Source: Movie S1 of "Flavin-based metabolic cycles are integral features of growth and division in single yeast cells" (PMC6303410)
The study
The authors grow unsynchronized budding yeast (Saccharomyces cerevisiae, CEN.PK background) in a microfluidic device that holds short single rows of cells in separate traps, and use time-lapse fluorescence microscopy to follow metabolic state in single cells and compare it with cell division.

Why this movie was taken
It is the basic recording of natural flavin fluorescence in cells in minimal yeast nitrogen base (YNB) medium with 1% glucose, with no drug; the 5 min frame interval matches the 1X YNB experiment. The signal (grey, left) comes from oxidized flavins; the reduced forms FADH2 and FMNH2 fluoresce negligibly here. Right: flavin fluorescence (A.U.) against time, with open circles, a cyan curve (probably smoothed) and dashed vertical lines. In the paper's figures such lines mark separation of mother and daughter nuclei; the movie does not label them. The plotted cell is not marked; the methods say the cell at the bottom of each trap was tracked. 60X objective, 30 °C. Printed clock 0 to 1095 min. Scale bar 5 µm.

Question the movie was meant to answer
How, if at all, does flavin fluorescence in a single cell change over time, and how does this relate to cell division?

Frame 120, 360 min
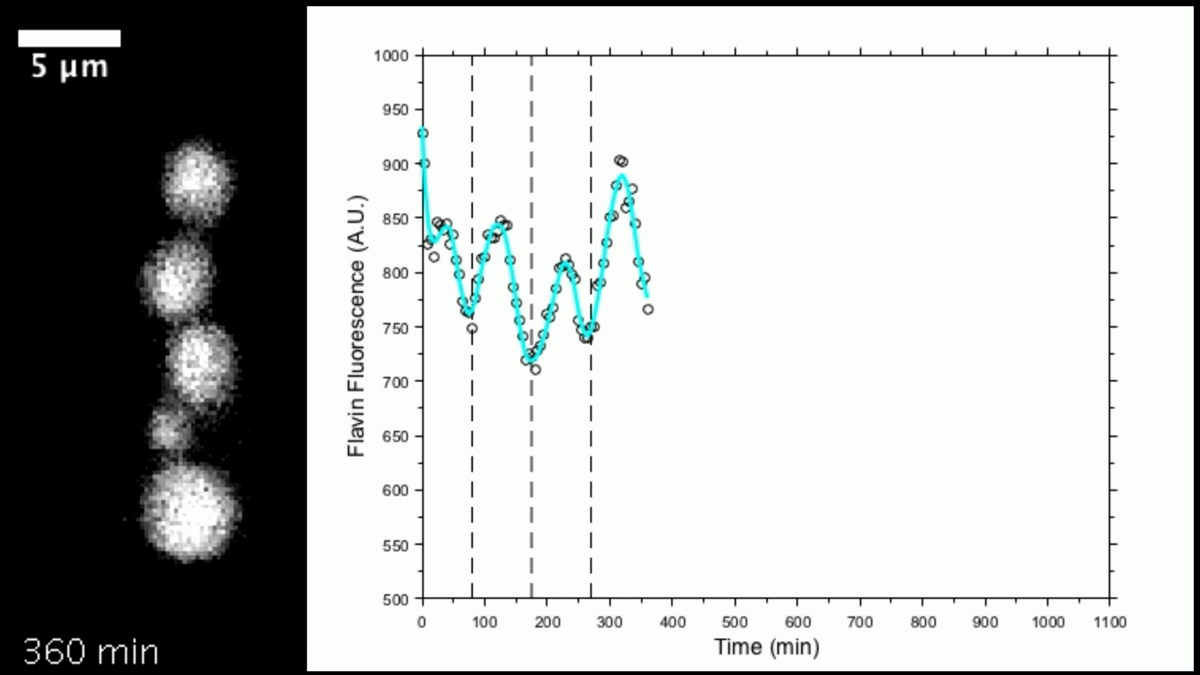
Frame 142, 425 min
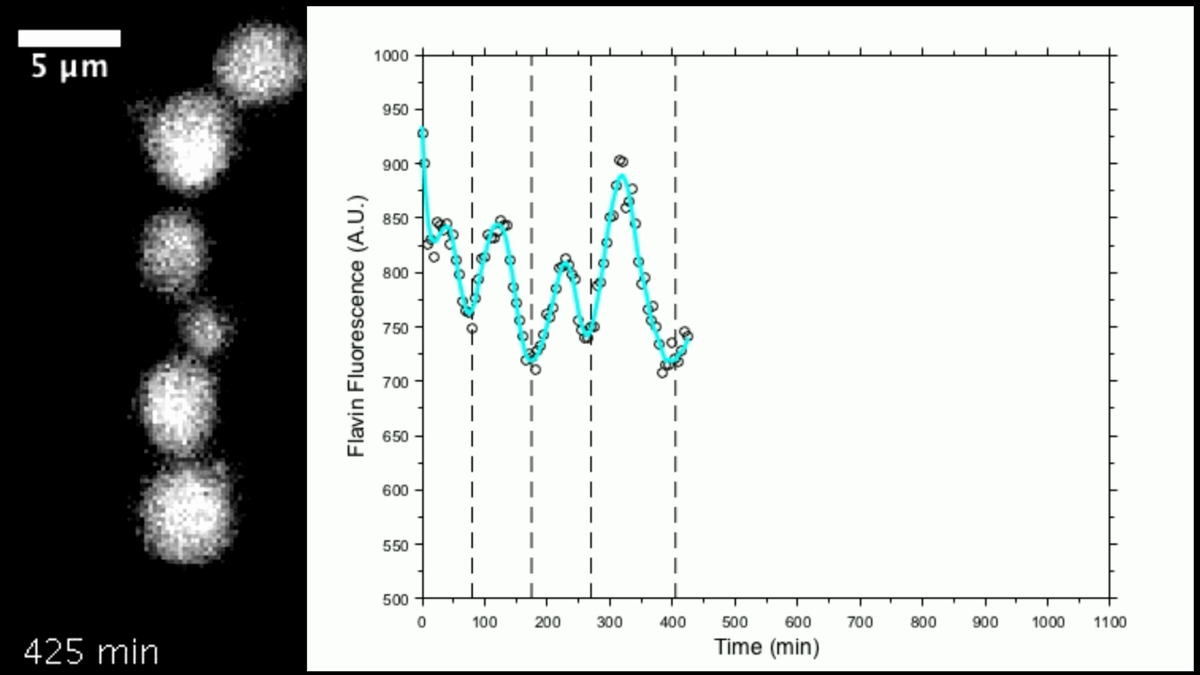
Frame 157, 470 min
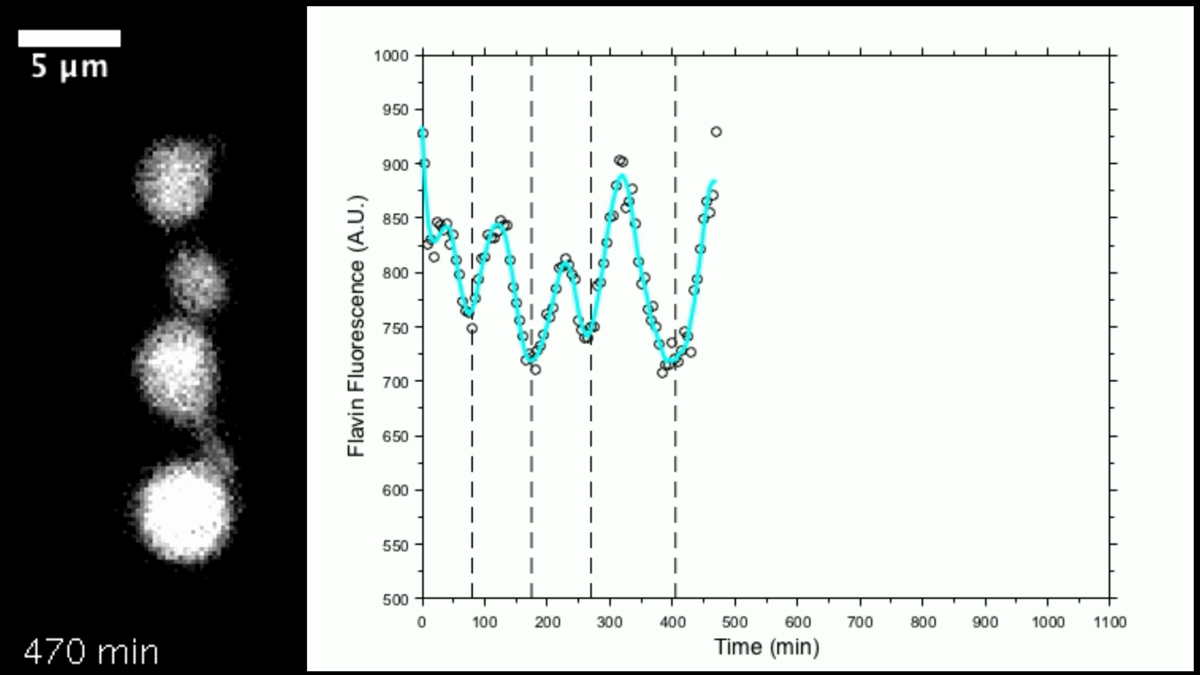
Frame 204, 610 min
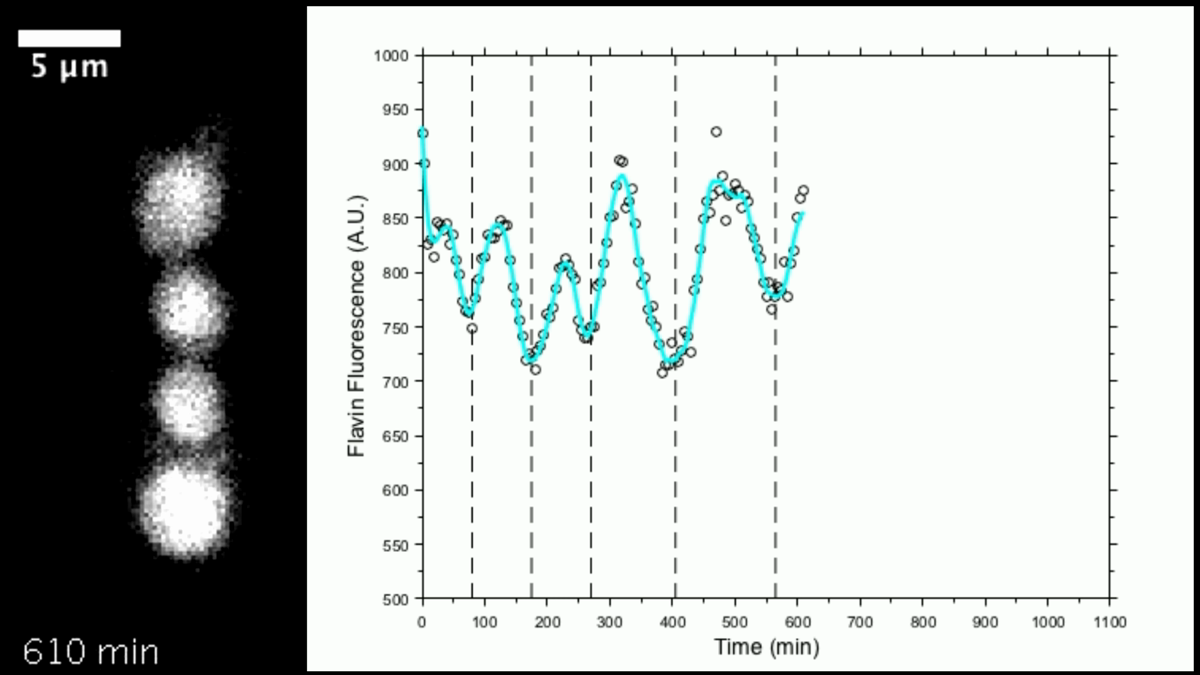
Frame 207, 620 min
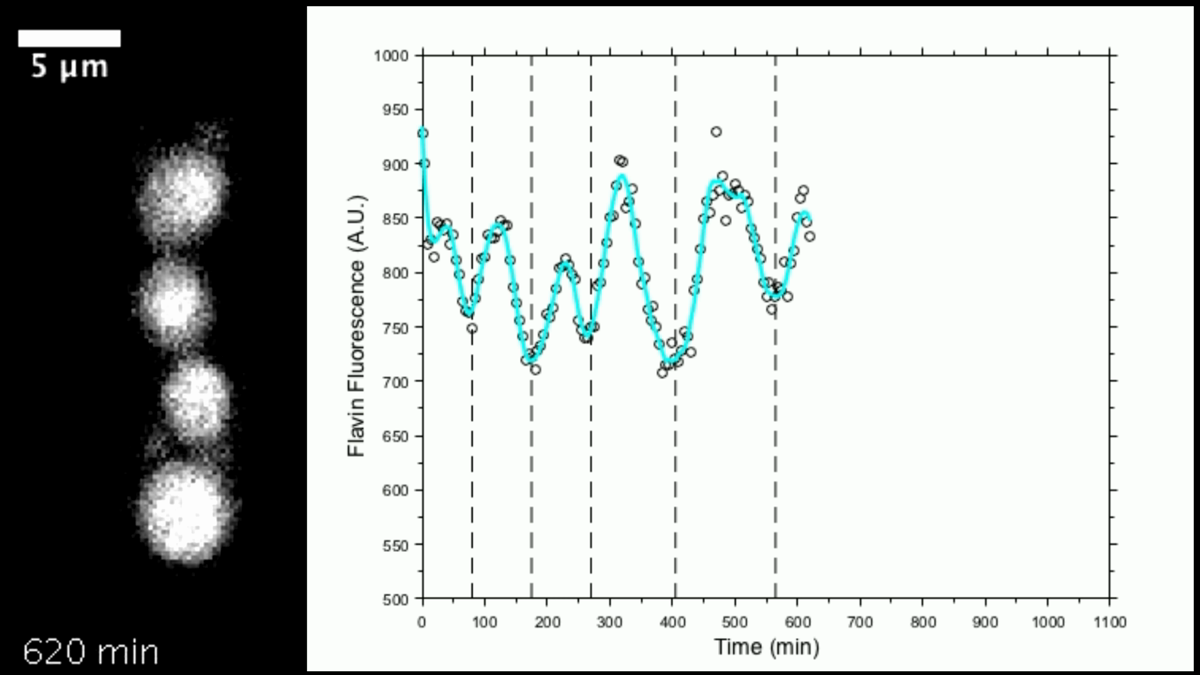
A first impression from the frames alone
In the long fifth cycle the daughter seems to bud before her mother, or the mother made an unmarked bud. Seen: between the fourth mark (405 min) and the fifth (565 min), two new cells appear between the mother and her fourth daughter. The first is a faint outgrowth from about 440 min, rounded by about 500 min. The second is a small bud from about 515-540 min. In the other cycles the mother rebuds first and the daughter follows. At 470 min the fourth daughter tapers toward the first outgrowth, which favours her as its parent. Established: budding yeast mothers usually pass Start before their daughters. Inference: if the outgrowth is the daughter's, the usual order is reversed, so the mother's delay is intrinsic to her and not caused by the shared medium. If it is the mother's, she made a bud with no flavin dip and no mark, and the one-to-one locking fails in this cycle. Either outcome matters.

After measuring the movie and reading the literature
A large yeast daughter probably budded before her mother
In one unusually long cycle of this yeast mother (1 of 7 that could be scored), her unusually large daughter probably made a bud 45-75 minutes before the mother did, the reverse of the other six, while a small separate speck against the mother's side confused the picture.

The test that would settle this, a brightfield or nuclear-marker image of the trap, is not available. Parentage below is inferred from projected flavin light, in one event.

A budding yeast mother usually rebuds before the daughter she has just released, because the daughter is born small. The question was whether this reversed in the long fifth cycle, or whether the mother made an unmarked bud.

Two new cells do appear between the mother and her fourth daughter. But the early 'outgrowth' merges two objects. One is a faint stub at the mother's right shoulder that appears between two frames (420 to 425 min), does not grow for 20 min, and stays until about 1000 min. The column shifts in that same frame, so a wedged particle is likeliest; an arrested bud is not excluded. The other is a real bud that begins at 440-470 min and grows steadily.

That bud more likely belongs to the daughter (75-80%). The link towards the mother is weak at 515-535 and 545-565 min, and at the 625 min tear the new cell moves up 79 px with the daughter. The daughter stops enlarging at about 440 min and shows no other bud until about 580. The mother's flavin falls only after the second bud. Against this, at 495-505 and in most frames from 595 the lower link is the brighter one, the tear comes after division, and counting the cell as the mother's would make her bud spacing regular. The bridge measure was not calibrated on a known pair.

On this reading the daughter leads in 1 of 7 scored cycles, by about 45-75 min; the mother leads in 6 of 7 by 20-35 min. About four cycles in Movie S4 are all mother first; the rapamycin movies cannot test it. Timings were read by eye, unblinded.

A known cause may fit the daughter's half: she was the largest measured at the mark (5828 px against 3332-4598 for seven others), and small birth size lengthens daughter G1 (PMC2756959). This is untested, and she was also larger than six others when she budded (7041 against 4843-6236 px), so a common size threshold does not explain it fully. The mother's delay is unexplained. A medium-wide arrest is unlikely, but the stub touched the mother, so an intrinsic delay is not shown.

The passages and figures viewed do not report budding order. What remains is a single, probable exception to mother-first budding, and no good evidence that the one-to-one locking failed.

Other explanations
1. The first cell is M's own unmarked bud and the locking failed. About 15%. For: regular bud spacing, near-normal mother lag, bright lower link at 495-505 min. Against: M would rebud at 515-520 with the first bud only about 3300 px, no mark and no flavin dip; D4 would go about 175 min without a bud; the cell moves with D4 at 625.

2. The stub is an aborted bud of M, and the bud at 515-520 min is a second attempt. About 10%; compatible with D4 as parent of the first cell. For: fixed on M for about 575 min. Against: full signal in one frame then flat for 20 min; starts 20 min after the mark, near the flavin trough; the column shifted in the same frame (D4 -107 to -116 px), as a wedged particle would give. Not decided.

3. The first cell was carried in. Below 5%: it grows in place from a faint point.

4. Encoding or splice artefact. Rejected: 220 unique images match the 220 clock steps.

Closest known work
PMC2756959 (Di Talia et al. 2009; opened, passages) is nearest. Same: small daughters have a longer G1, mothers show little size control, so a large-born daughter should bud early; its Fig S4 legend says T1 is longer in daughters for 'almost all' pairs, which leaves room for rare reversals. Against a pure size account, it reports a daughter delay even at equal size. Left as new: one described pair, with the mother's flavin plateau during her delay.
PMC6303410 (source; opened): locking of flavin cycle and division in one cell per trap, no pedigree order.
PMC4016136 and PMC6584508 (not opened; search hits): stochastic cell-cycle models, leads only. Searches on reversed order and aborted buds gave no direct match; they cover only open PubMed Central titles and abstracts.

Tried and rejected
D4's flavin as a parentage test: core signal is clipped near white (217-244) and shows no clear fall, so it neither supports nor excludes D4. Inner ring around the mother: blurred after 425 min, outer ring used. Small-kernel segmentation split large cells, so a broader kernel replaced it. The mother's shoulder bump as root of the first cell: dropped because it stays behind until 1000 min. Bridge values after 625 min: at 635 the cell index shifts, so not used.

